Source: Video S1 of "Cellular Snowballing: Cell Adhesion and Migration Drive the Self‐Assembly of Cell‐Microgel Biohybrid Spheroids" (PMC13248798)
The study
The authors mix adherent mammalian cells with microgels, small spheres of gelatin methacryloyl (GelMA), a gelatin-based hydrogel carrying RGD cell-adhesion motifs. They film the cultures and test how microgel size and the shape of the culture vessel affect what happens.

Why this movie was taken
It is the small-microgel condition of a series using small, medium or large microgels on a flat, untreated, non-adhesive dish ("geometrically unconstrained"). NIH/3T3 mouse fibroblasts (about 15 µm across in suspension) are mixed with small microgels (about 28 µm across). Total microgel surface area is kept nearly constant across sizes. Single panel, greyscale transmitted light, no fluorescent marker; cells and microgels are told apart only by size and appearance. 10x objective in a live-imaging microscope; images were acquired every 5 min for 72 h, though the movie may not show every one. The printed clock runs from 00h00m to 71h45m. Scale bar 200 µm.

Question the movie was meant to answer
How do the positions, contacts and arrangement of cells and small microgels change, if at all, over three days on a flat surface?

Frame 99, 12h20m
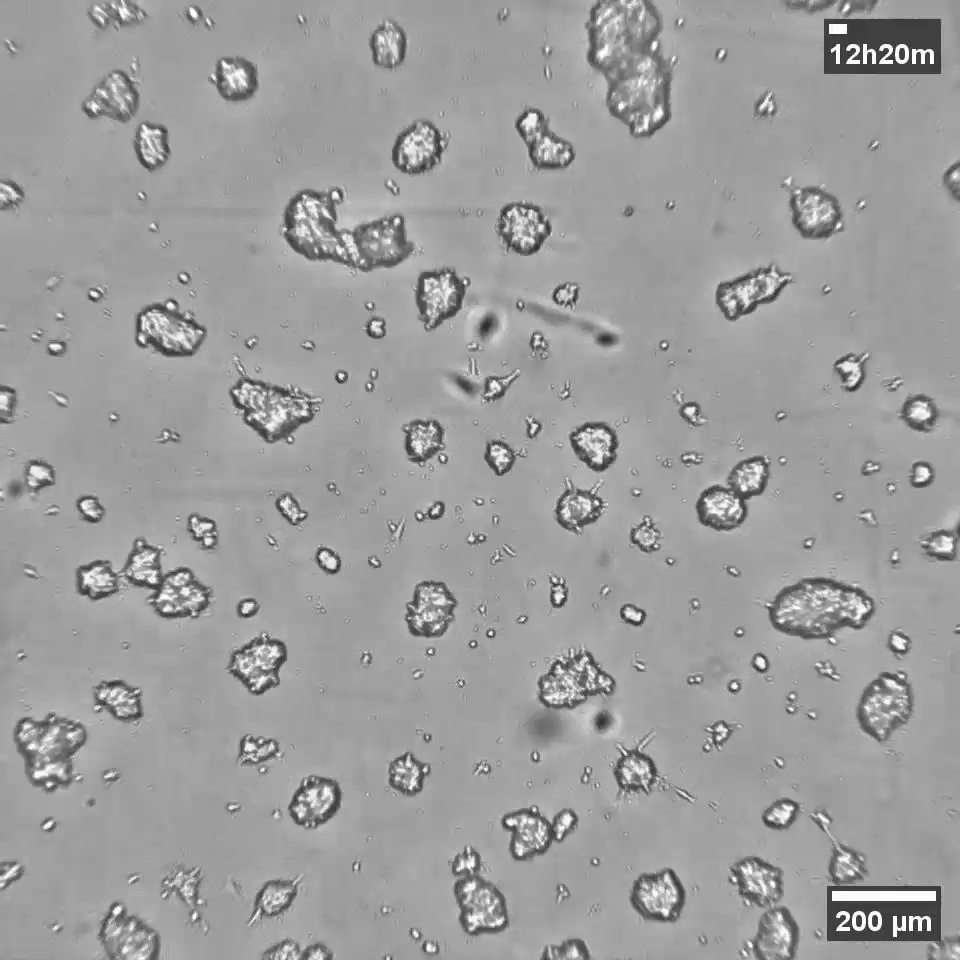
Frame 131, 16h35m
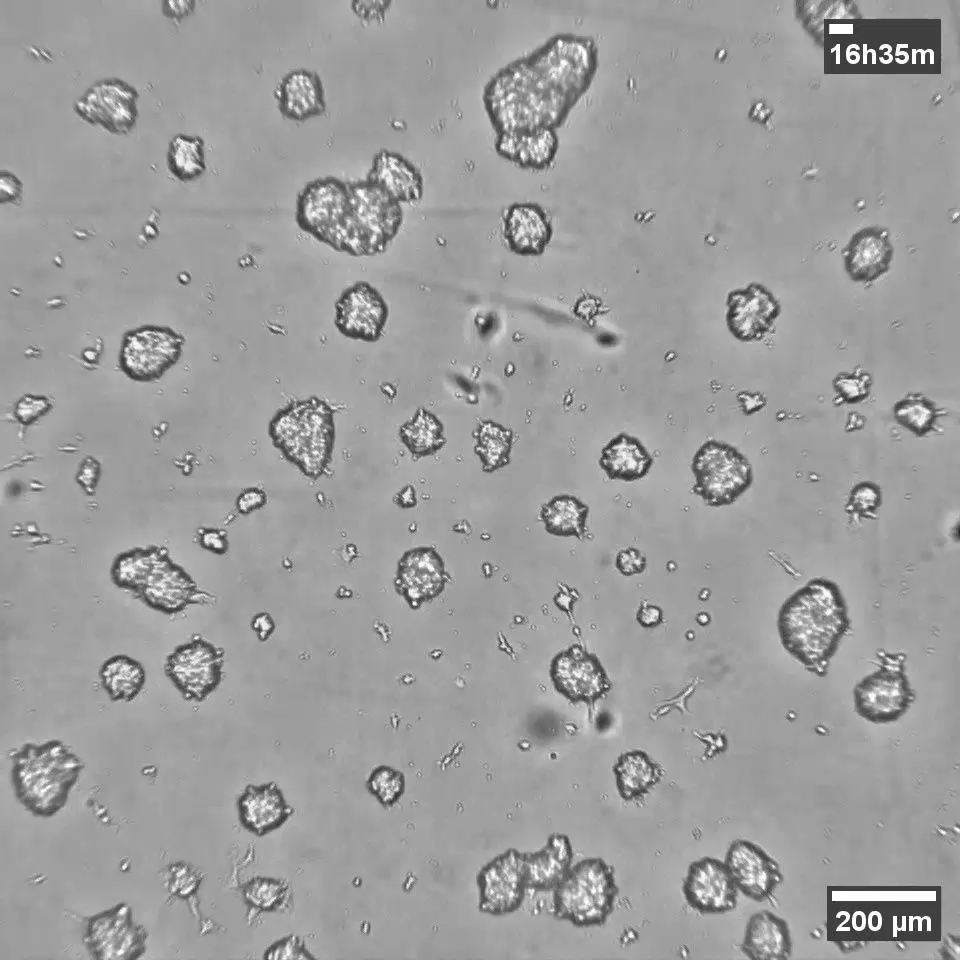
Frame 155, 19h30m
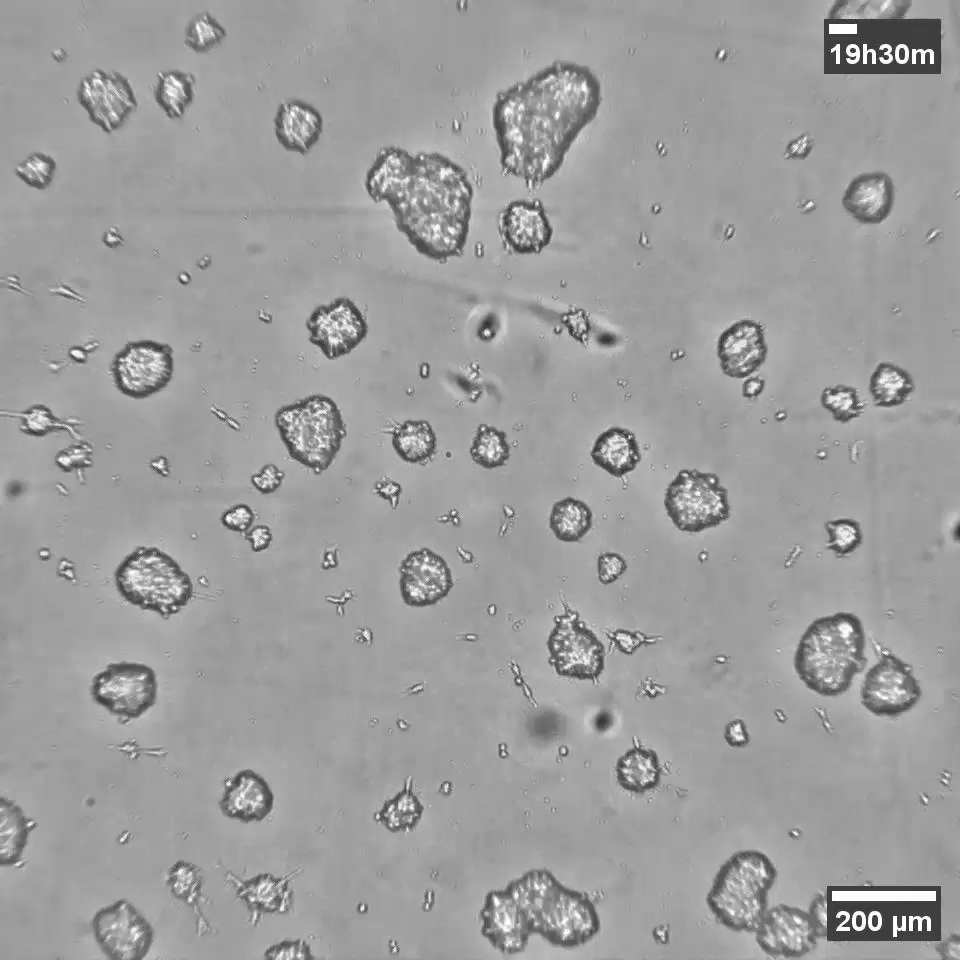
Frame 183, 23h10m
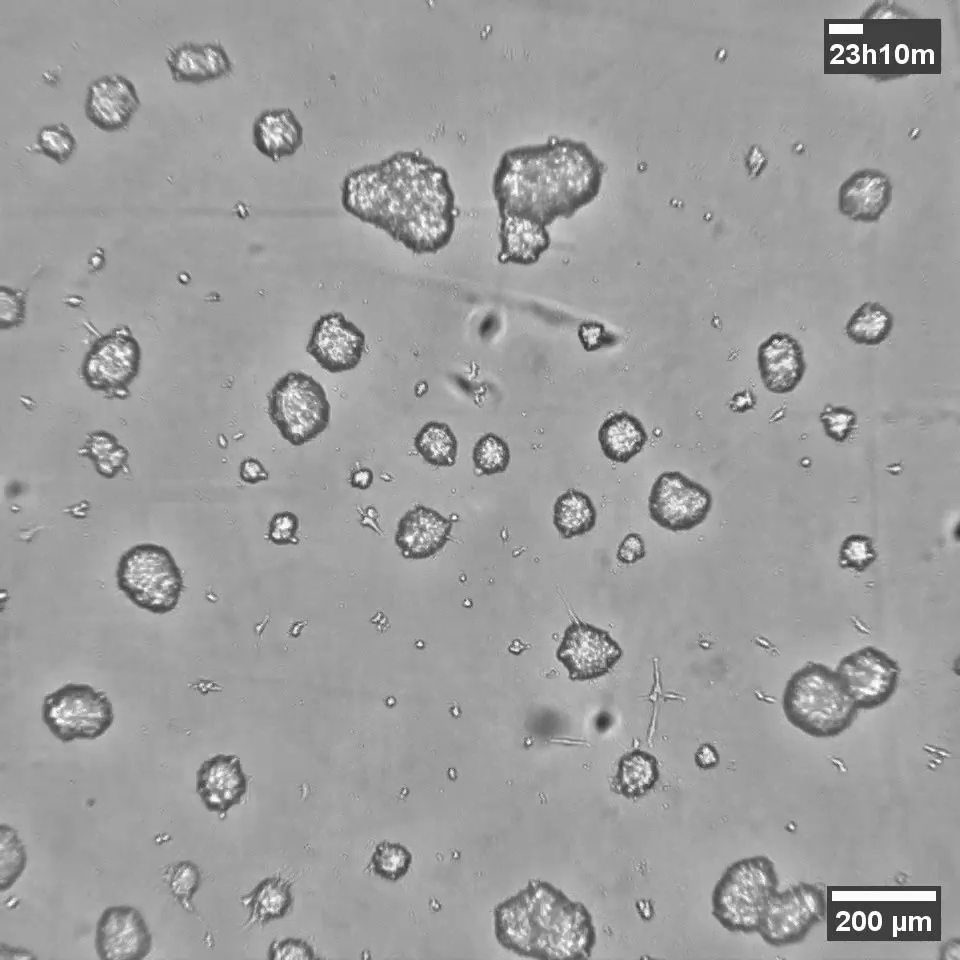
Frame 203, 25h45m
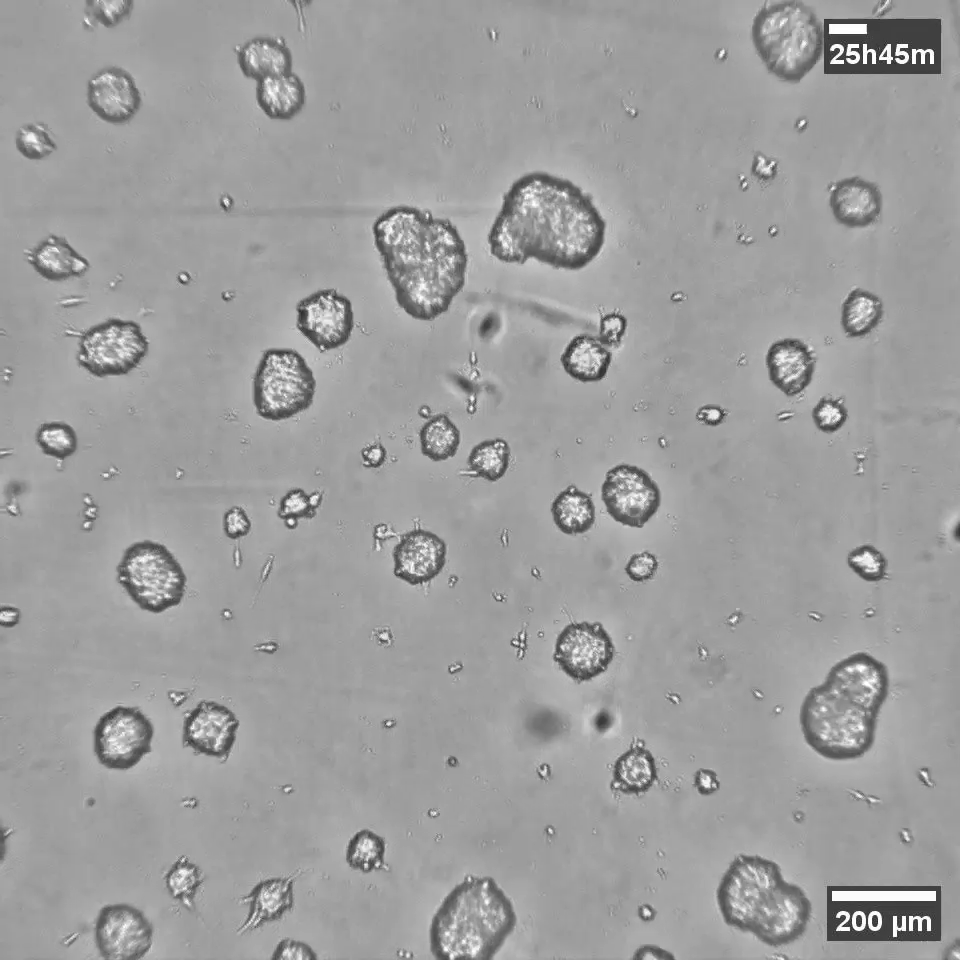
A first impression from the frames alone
Anchor inheritance: travelling aggregates stop after joining a stationary one. Seen: the large upper aggregate moves down the field until it joins a small neighbour that had hardly moved since about 06h. The fused body then stays at that site for roughly two days. The bottom traveller stops on meeting a neighbour that had stayed in place for tens of hours, and the fused mass shifts toward that site. The upper-left aggregate meets a long-stationary body at 66h35m and settles there. Inference: the stationary partner has a lasting foothold on the dish (spread cells, deposited matrix, a defect), and fusion passes that foothold to the larger tissue. This would make motility self-limiting and help explain why no single mass forms. There are only three cases.

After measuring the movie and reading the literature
Moving cell clumps park after joining stationary ones
In one dish of fibroblasts and small gel beads, all six travelling clumps that could be followed after fusing with a clearly stationary clump moved little afterwards, usually ending near the stationary partner's spot even when it was smaller; travellers also sometimes stopped alone, and why a clump is stationary was not tested.

Fibroblasts gather gel beads into clumps that crawl, meet and fuse. The first reader saw three travellers stop after joining a stationary clump. No adhesion was imaged and no anchor released, so the cause is untested.

Two of the three cases are firm; the third has only about 5 h of follow-up. Clumps fall into persistent states: of 91 stationary windows, 83 stayed within 30 um later. In the upper case the partner had moved 4 um in 5 h and the traveller, with three times its area, 137 um. Nine hours on, the fused centre lay 28 um from the partner's site but 179 um from the pair's volume-weighted centre. The bottom case ended 51 against 122 um. In all five informative cases the fused centre finished nearer the stationary site.

All six scorable fusions with a partner that moved at most 25 um in 5 h were followed by 2-48 um of movement between 4 and 9 h; eight with mobile partners moved 47-172 um (p=0.0013). The limits are real. Travellers also stop alone: 31 of 86 control windows, or 17 of 35 tracks taken once, moved 50 um or less, so against them the excess is modest (p=0.027). Relaxing the cutoff to 30 um adds two fusions, and both kept moving. One fused body left its site after about 60 h. Classes were unblinded.

A local hold on the dish that passes to the merged tissue is my best reading, at about even odds. Processes surround one stationary clump, and in the medium-microgel movie an aggregate stays on a bead rooted by spread cells for about 10 h. Large microgels gave no test. Yet stationary clumps can swivel, two by net angles of about 250 and 450 degrees in 10 h, which suggests a central pivot or a shallow dip, not rigid roots. A dip is not excluded.

The paper reports slower merging and late arrest and credits lost propulsion. Its Fig S11 seems to plot this very movie, flipped: six late discs fall within 9 px of my stationary bodies. The sites are thus already in print, uncommented in what I read. Sorting fusions by partner mobility is what remains new; PMC7001941, opened, models every aggregate as moving at random. Five searches found nothing closer. Imaging the contact zone, or detaching one anchor, would decide between hold and dip.

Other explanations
1. Ordinary slowing: travellers often stop alone (31/86 windows <=50 um), and stillness rises from 0.21 at 12 h to about 0.5 late. It explains some stops, but not the shift onto a small partner's site (5 of 5). About 0.25.
2. Dish geometry (dip, scratch, local chemistry) holds whatever sits there. Fits fixed sites, re-centring and swivelling in place; most sites show no visible defect. Not excluded; about 0.15.
3. The stationary partner is dead weight, or the fused body lacks propulsion (the paper's arrest idea). In case 1 the partner was about a third of the traveller's area, and mobile-mobile fusions continued. About 0.08.
4. Drift or segmentation artefact: debris is fixed and raw crops agree. Below 0.02.

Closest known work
Nearest opened: PMC13248798 (source, opened in part): plots these sites and reports late arrest, with a loss-of-propulsion explanation. PMC7001941 (opened, passages): glioma cells aggregate on substrates of tunable adhesion; its model gives every aggregate a random step falling with cell number. Same: moving aggregates that merge, adhesion matters. Differs: no stationary class or capture in the passages read. Abstract openings only: PMC3422298 (migration-driven aggregation), PMC7387529 (spheroid fusion), PMC10483614 (coalescing clusters). What is left as new: sorting fusions by partner mobility, and the shift onto the stationary site. Holding by local adhesion is itself a familiar idea.

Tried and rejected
Loose first segmentation replaced; first script gave nothing. Size as cause: wide spread in every class. Case 2 was misseeded in a check and redone in a check. Seeds for 11>10 and 58>55 fell on one body; tracks confirm movers (164 and 121; 93 and 257 um per 5 h). 24>30 was mobile before contact (52 um) and has no later window. 18+19 joined two stationary bodies and is not counted; left-edge>48 is clipped and judged by eye. 15>19's partner was 25 um over 5 h but 44 over 10 h. Control windows may include mobile-mobile fusions.

